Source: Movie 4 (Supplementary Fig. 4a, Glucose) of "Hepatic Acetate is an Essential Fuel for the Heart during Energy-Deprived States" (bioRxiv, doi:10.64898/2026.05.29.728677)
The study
The authors ask how mouse hearts and isolated mouse heart muscle cells use different substrates, in particular acetate, when nutrients are plentiful or scarce, and how this relates to beating.

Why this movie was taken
It belongs to a set on spontaneous beating of cultured cardiomyocytes in nutrient-rich medium (DMEM), with or without added acetate. This one is labelled "Glucose" and is probably the condition without added acetate; the paper does not say so explicitly. The cells are primary cardiomyocytes from newborn mice (postnatal day 1-3), enriched by pre-plating to remove fibroblasts; no gene knockdown is described for this set. Single panel, transmitted light on an inverted microscope, with no fluorescent marker. The printed clock runs from 00:00:00 to 00:00:15, most likely 15 s in real time; 128 frames, so about 0.12 s apart if evenly spaced. Scale bar 20 µm according to the figure legend.

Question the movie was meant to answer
Do the cells in this field show spontaneous contractions in this medium, and if so where, how often and how regularly?

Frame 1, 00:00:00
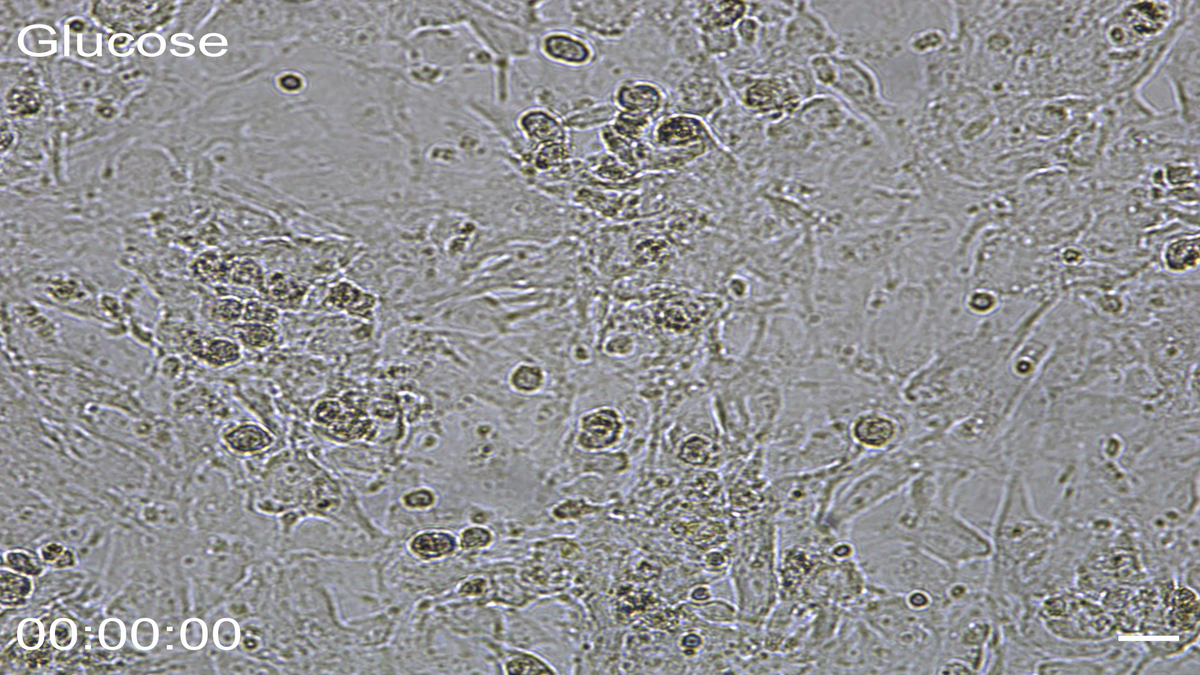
Newborn mouse heart muscle cells have attached and spread into a nearly continuous layer, the arrangement in which they can pull on the dish and on one another. In such cultures generally, some cells depolarise spontaneously; calcium enters through L-type channels, triggers further release from the sarcoplasmic reticulum, and lets myosin pull on actin until SERCA and the sodium-calcium exchanger clear it. Gap junctions can pass the beat to neighbours. Each cycle costs ATP, for myosin, calcium pumping and the sodium pump, which links beating to fuel supply. Here the cells probably rely on the glucose and amino acids of DMEM without added acetate, and the test is whether they beat at all, where, and how regularly.

At time zero the layer holds flat, thin cells with stretched edges and fibre-like ridges, between islands of thicker, granular cells that are probably cardiomyocytes. Some of the flat cells may be fibroblasts that survived pre-plating; without a marker, the two cannot be told apart securely. Round, refractile cells sit singly or in clumps on top, probably poorly attached or dying, so any movement of theirs could be passive, towed by the layer beneath. One still frame cannot separate resting cells from contracted ones; beating would appear as quick, repeated shortening with recoil.

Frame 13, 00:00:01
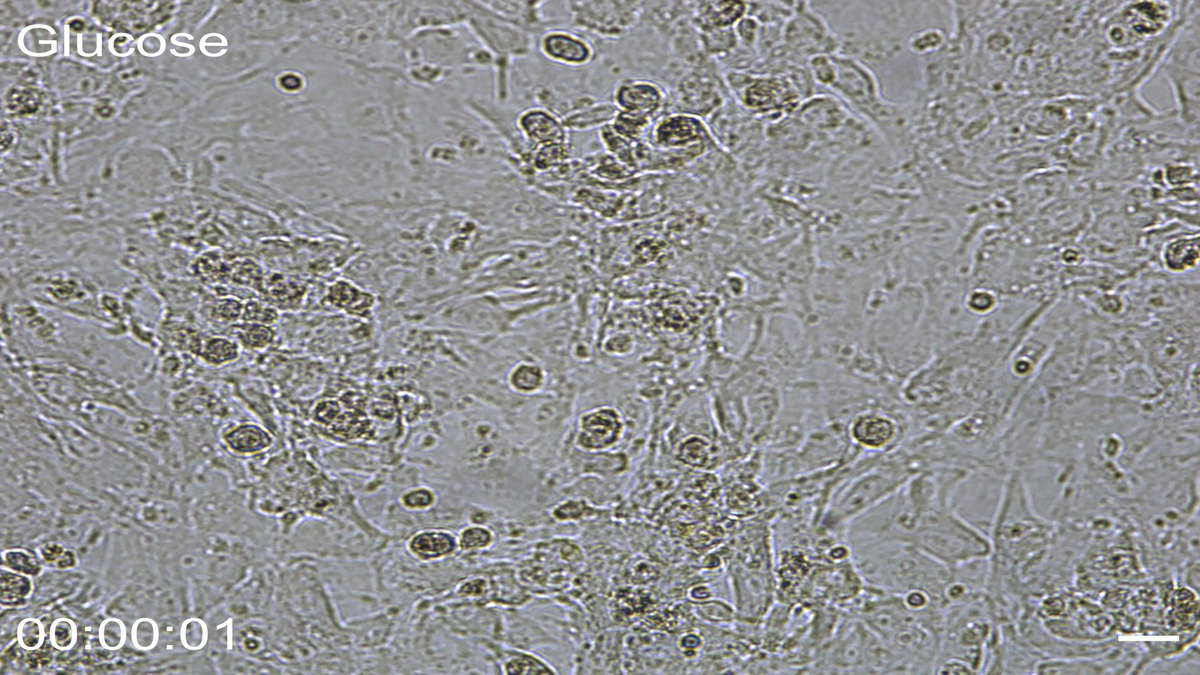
The layer is already beating, and by the end of this interval it is caught in a full contraction. Small round cells beside the lower central island had jumped toward it and back twice in the first second, each time within about a quarter of a second, with weaker twitches in the upper part of the layer between. Now the upper and lower central islands and the cluster beside them shorten together, and the round cells next to the lower island are drawn in by about 1 µm. They are probably towed by the layer beneath, as suspected earlier.

Cells on opposite sides of each central island move toward each other, while the large round cell between the islands stays almost in place. Such convergence needs shortening within the islands and excludes a stage jolt. So quick a pull fits excitation, calcium release and myosin force better than crawling, which would be slower and steadier. Whether gap junctions or mechanical pull link the islands is not yet clear. Several twitches within 1.5 s already suggest more than one beat per second.

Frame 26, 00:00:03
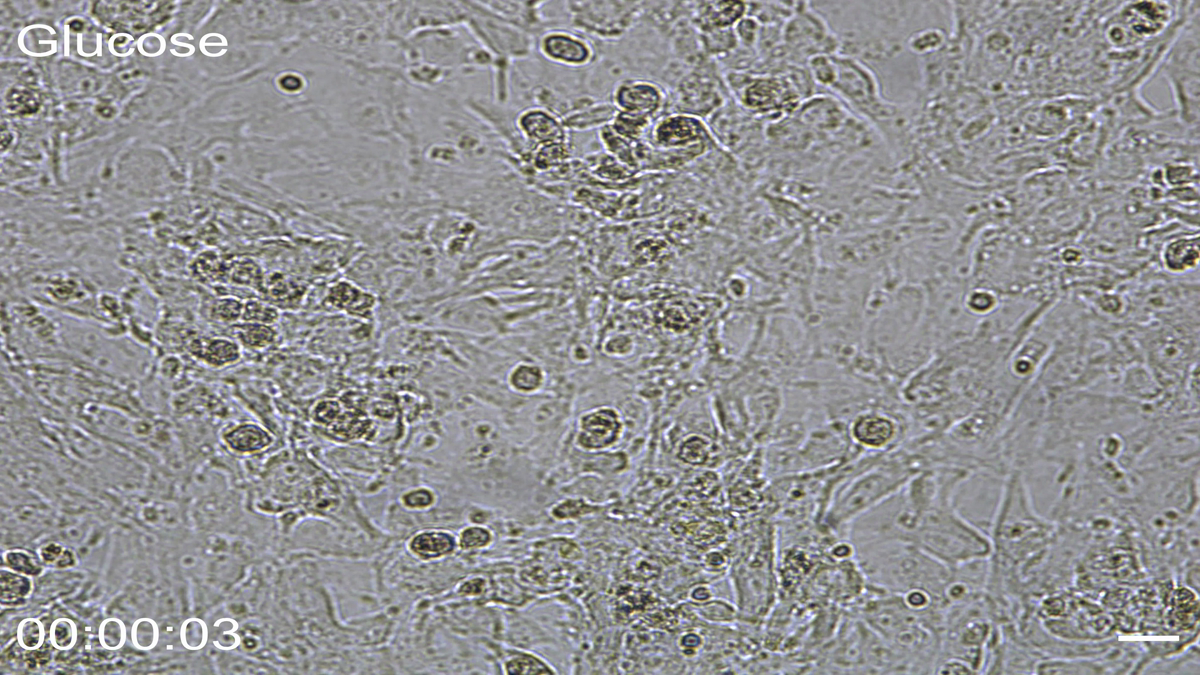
The layer has beaten three more times and then fallen quiet. After the contraction in the last note, the islands sprang back within about a tenth of a second, shortened again, relaxed, and gave two further twitches about 0.25 s apart. Each time, the small round cells beside the lower central island were drawn in by up to about 1 µm and returned to the same resting place. The four strong twitches fall within roughly 0.8 s, a rate above 3 per second, which is fast but natural for mouse heart muscle.

The recoil shows that myosin releases and stretched neighbours pull the cells back before the next beat. That probably means SERCA and the sodium-calcium exchanger clear calcium within 0.1-0.2 s, although movement cannot show calcium.

For the last 0.7 s of the interval the islands have stayed at rest, apart from faint movement in the upper layer. The pacing source may have paused after a short run. Frames 0.12 s apart barely resolve these twitches, so weak or badly timed ones may be hidden.

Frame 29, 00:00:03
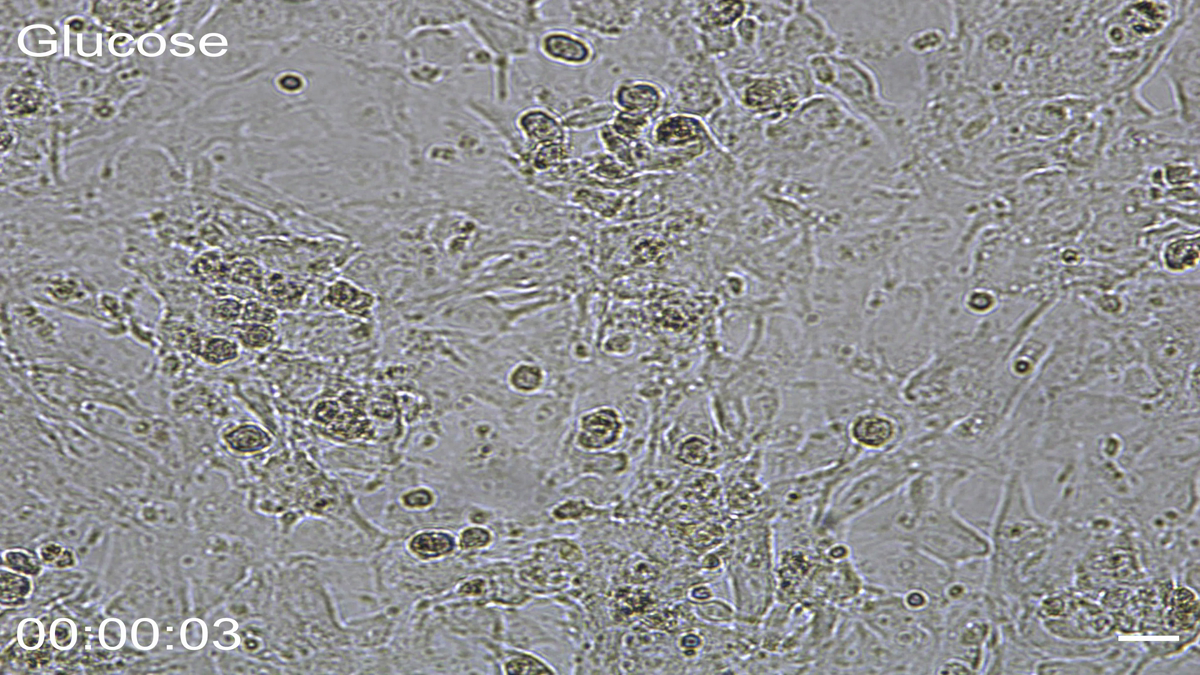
The layer has started to beat again after a pause of about a second. The islands lay still until the last tenth of a second, when the far upper layer stirred faintly. Then both central islands, the lateral cluster and the flat cells near the far edge shortened together, and the small round cells beside the lower island were drawn in by about 1 µm. The amplitude matches the earlier full beats, so the pause cost no visible force.

Beating here therefore comes in a quick run, a rest, and a restart, rather than at one slow even pace. A pacing cell that takes longer than usual to drift to threshold, or a wave that briefly fails to reach this field, could produce the gap. In other mouse heart cultures, intervals likewise vary widely, with short runs and longer pauses, and the site of origin switches often (PMC9541716).

The separate sites moved within one frame. Excitation in such cultures travels near 29 cm/s (PMC9541716) and would cross this field in a couple of milliseconds, too quickly to order here; mechanical towing also remains possible.

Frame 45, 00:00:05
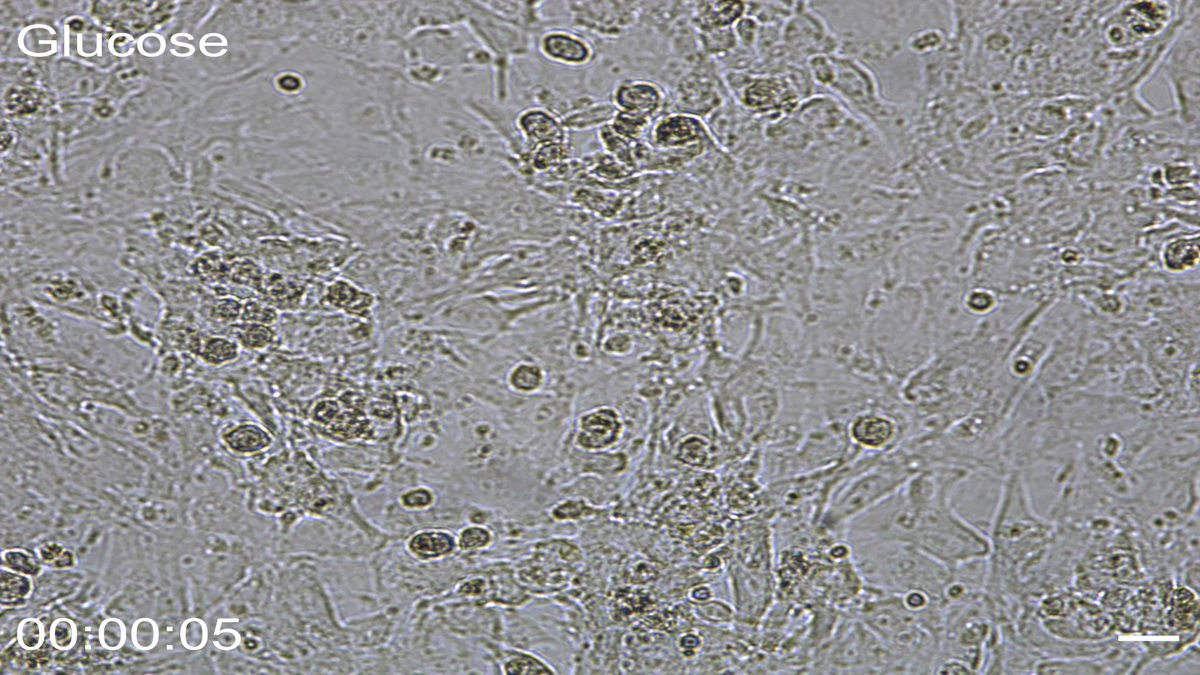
The layer is beating in a steady fast run, with no rest like the earlier one. The islands have relaxed and shortened about six times in this interval of just under 2 s, near 3 per second, and they end fully contracted. Successive twitches come 0.25-0.35 s apart. Between them the granular islands and the small round cells return to nearly the same resting position, so myosin lets go completely each time instead of sustaining tension.

In the middle of the run the upper and lower parts of the layer fall slightly out of step: the upper island is shortened in one frame while the lower one is more displaced in the next. Slow or broken conduction might do this, but a lag of that size is far longer than normal gap-junction spread, and the camera reading the field line by line could give the same effect. By the last beat all sites are displaced together again.

The large round cell between the islands barely moved, so the pull remains local. At this rate ATP must be supplied fast enough for repeated calcium pumping and full relaxation, but that does not identify its fuel.

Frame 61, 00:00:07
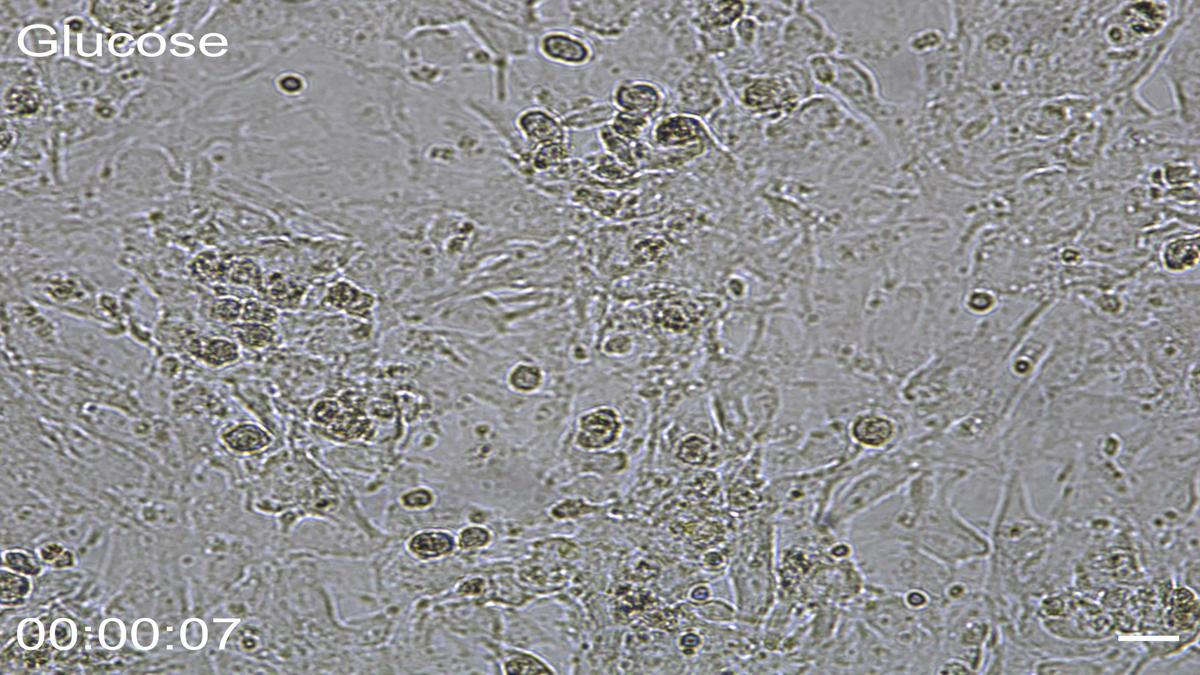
The layer keeps up its fast run and has now paused at rest. The islands let go of the last contraction, then shortened five more times in about 1.3 s, followed by a faint twitch mainly in the upper and far parts of the layer. Early in the interval the whole field contracted together, each time relaxing within about a tenth of a second. Later the upper and lower islands alternate from frame to frame, so that one or other is displaced almost continuously and little rest is visible between beats.

This loss of step could mean that separate cell groups follow slightly different delays, or simply that the beats now fall differently between the camera's samples. The beats themselves are secure, because cells on opposite sides of an island still converge. The cells in the lower corner hardly move, which places the pull around the islands.

Full return to rest at the end means that calcium removal and cross-bridge release still finish, even after more than a dozen beats at about 3 per second.

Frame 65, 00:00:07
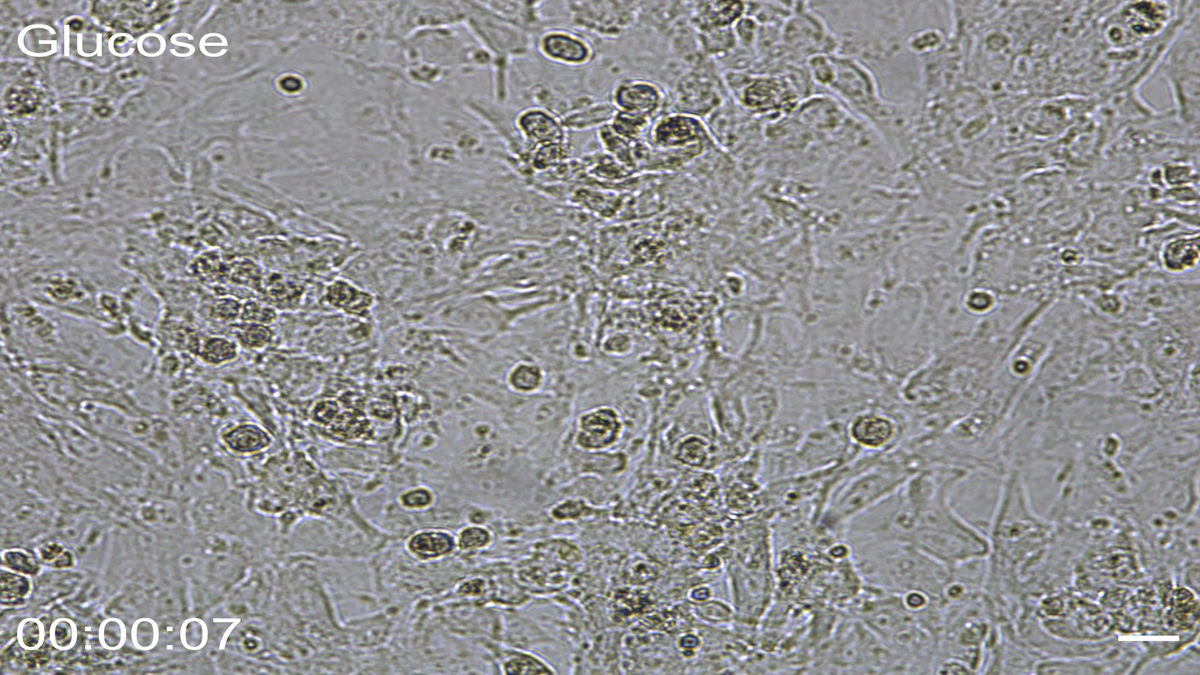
The layer has contracted twice in half a second, continuing the rhythm of the earlier runs. A slight movement of the upper and far parts came first. Then the islands shortened fully, relaxed completely, and shortened fully again about 0.25 s later. Both beats drew cells on either side of the upper central island toward its centre and pulled the small round cells beside the lower island inward by up to about 1 µm.

The pair is probably two ordinary beats, because the same spacing appeared in the previous runs and the displacement is equal both times. Mouse heart muscle can relax and refire at this pace; the second beat needs no afterdepolarisation to explain it. Equal amplitude also suggests that the sarcoplasmic reticulum refills enough between them, although calcium itself is not seen.

The upper and lower islands, the lateral cluster and the flat cells by the far edge moved in the same frames, consistent with one wave reaching them all through gap junctions or with towing.

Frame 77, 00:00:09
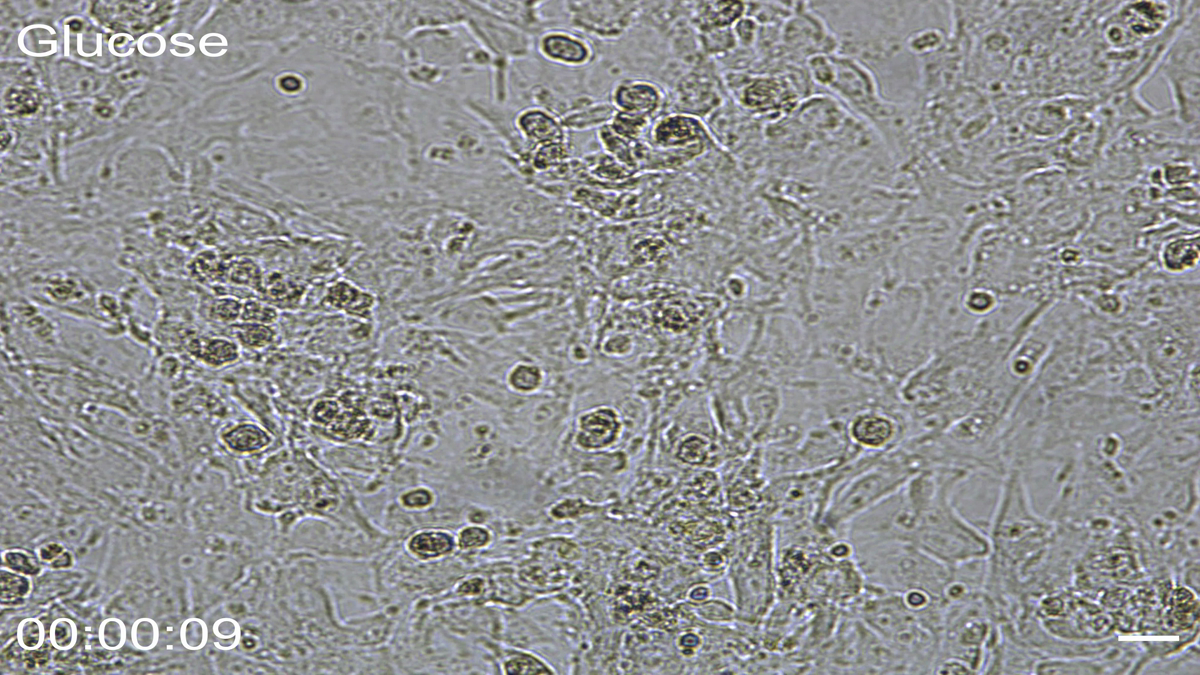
The layer has beaten about four more times and is caught at rest. The islands relaxed, gave two full contractions about 0.25 s apart, and then continued at 0.3-0.4 s intervals. In the first two, both central islands shortened together. In the later two, the upper island and the lateral cluster contract fully while the lower island moves little in the same frame and more in the next or not at all strongly, so the two fall out of step again.

The smaller displacement of the lower island might mean weaker shortening there, but more probably its peak falls between frames, since each twitch lasts only about one or two samples. The spacing still gives about 3 beats per second, so the same fast pacing continues.

After each twitch the cells return to their resting places. Myosin therefore still detaches fully, and calcium removal and ATP supply appear to keep up, although movement cannot show which fuel is being used.

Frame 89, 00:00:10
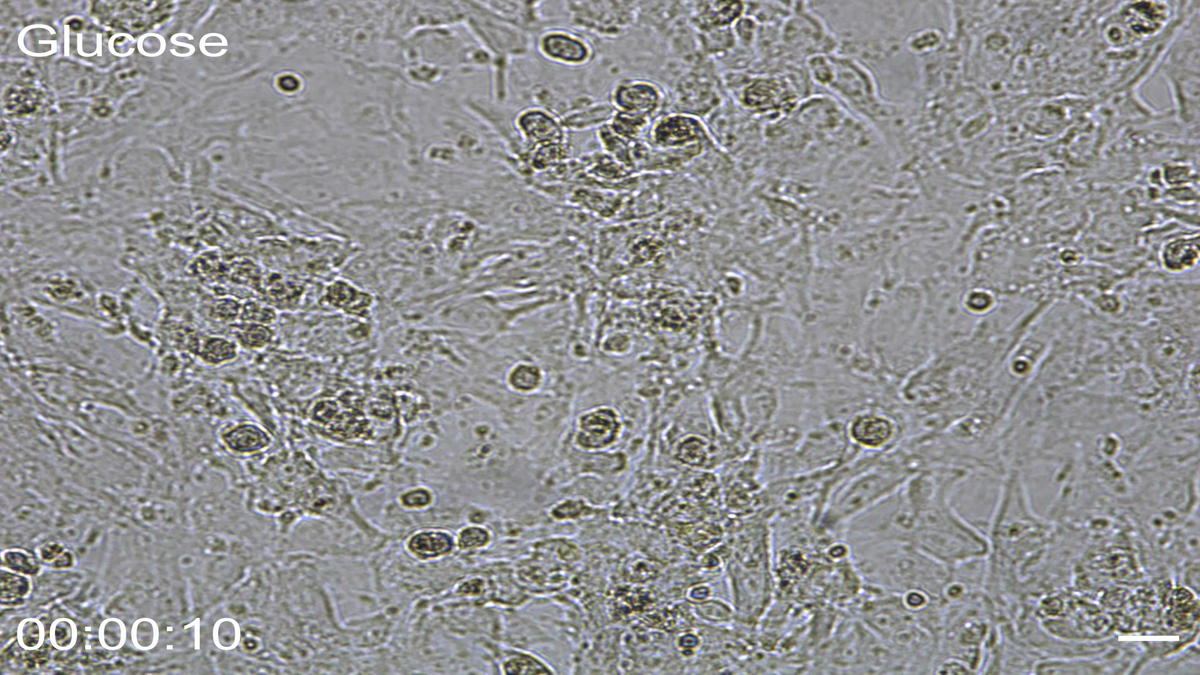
The layer has beaten about three times, rested for roughly half a second, and just contracted again. The first twitch shows mainly in the upper and far parts of the layer. The next two displace both central islands, about 0.25 s apart, with the small round cells beside the lower island drawn in and released each time. Then the islands lie almost still, with only faint upper movement, before a full contraction of all sites at the end.

This second pause resembles the one near 00:00:03: a run of quick beats, a short silence, then a restart at full strength. The long intervals, not the short ones, are now the irregular feature. A pacing site might be slowing or handing over to another, or the wave might fail to enter this field; the movement cannot separate these. The faint upper movement also leaves open that a beat fell mostly between frames.

The full strength of the restart argues against failing contraction, so the timing changed without obvious loss of force.

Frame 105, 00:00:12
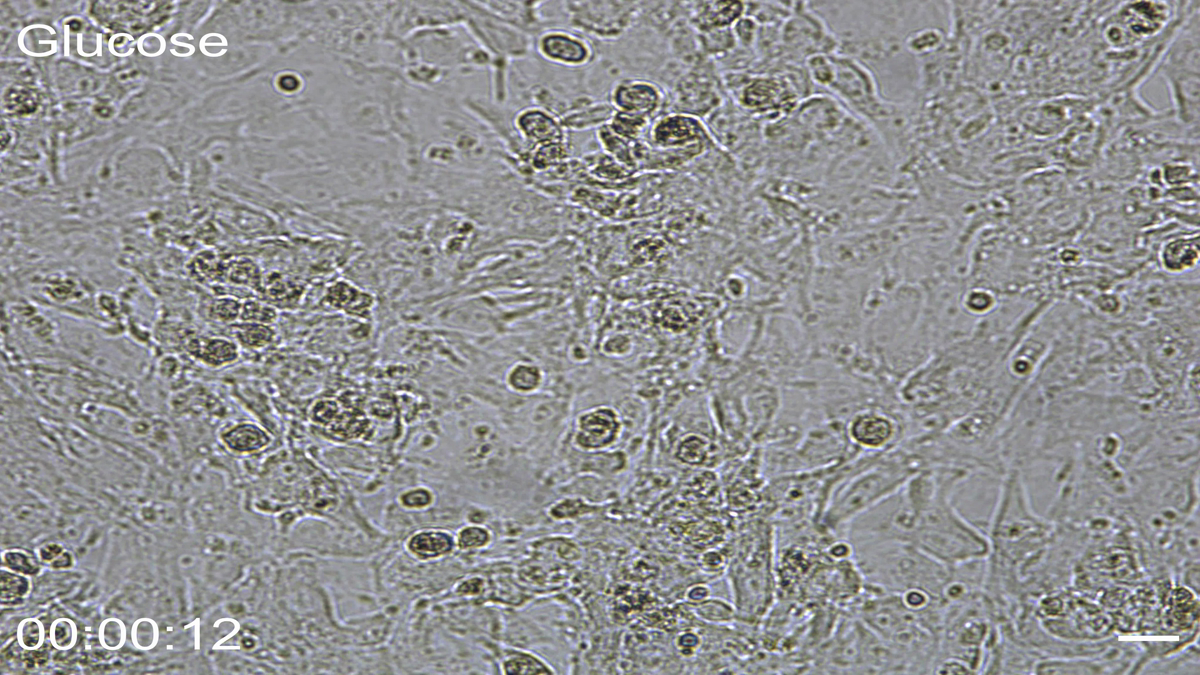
The layer released its last contraction, rested for about half a second, and then beat quickly again before this frame, where it is at rest. From near 00:00:11 it gave about four contractions and a weaker one, most of them 0.25-0.35 s apart. The lower island barely stirred during the pause, so the silence is at least nearly complete there.

In this run the upper and lower islands rarely reach full displacement in the same frame: the upper island, with the upper and far parts of the layer, is displaced first and the lower island in the next frame. The last twitch reaches mainly the upper part. Partial conduction or a second pacing site could do this, but so could beats falling unevenly between samples while the camera reads the field line by line.

The pause followed by another fast run repeats the earlier pattern. Each run ends in full recoil, so relaxation remains complete. Afterdepolarisation is not needed to explain beats at this spacing.

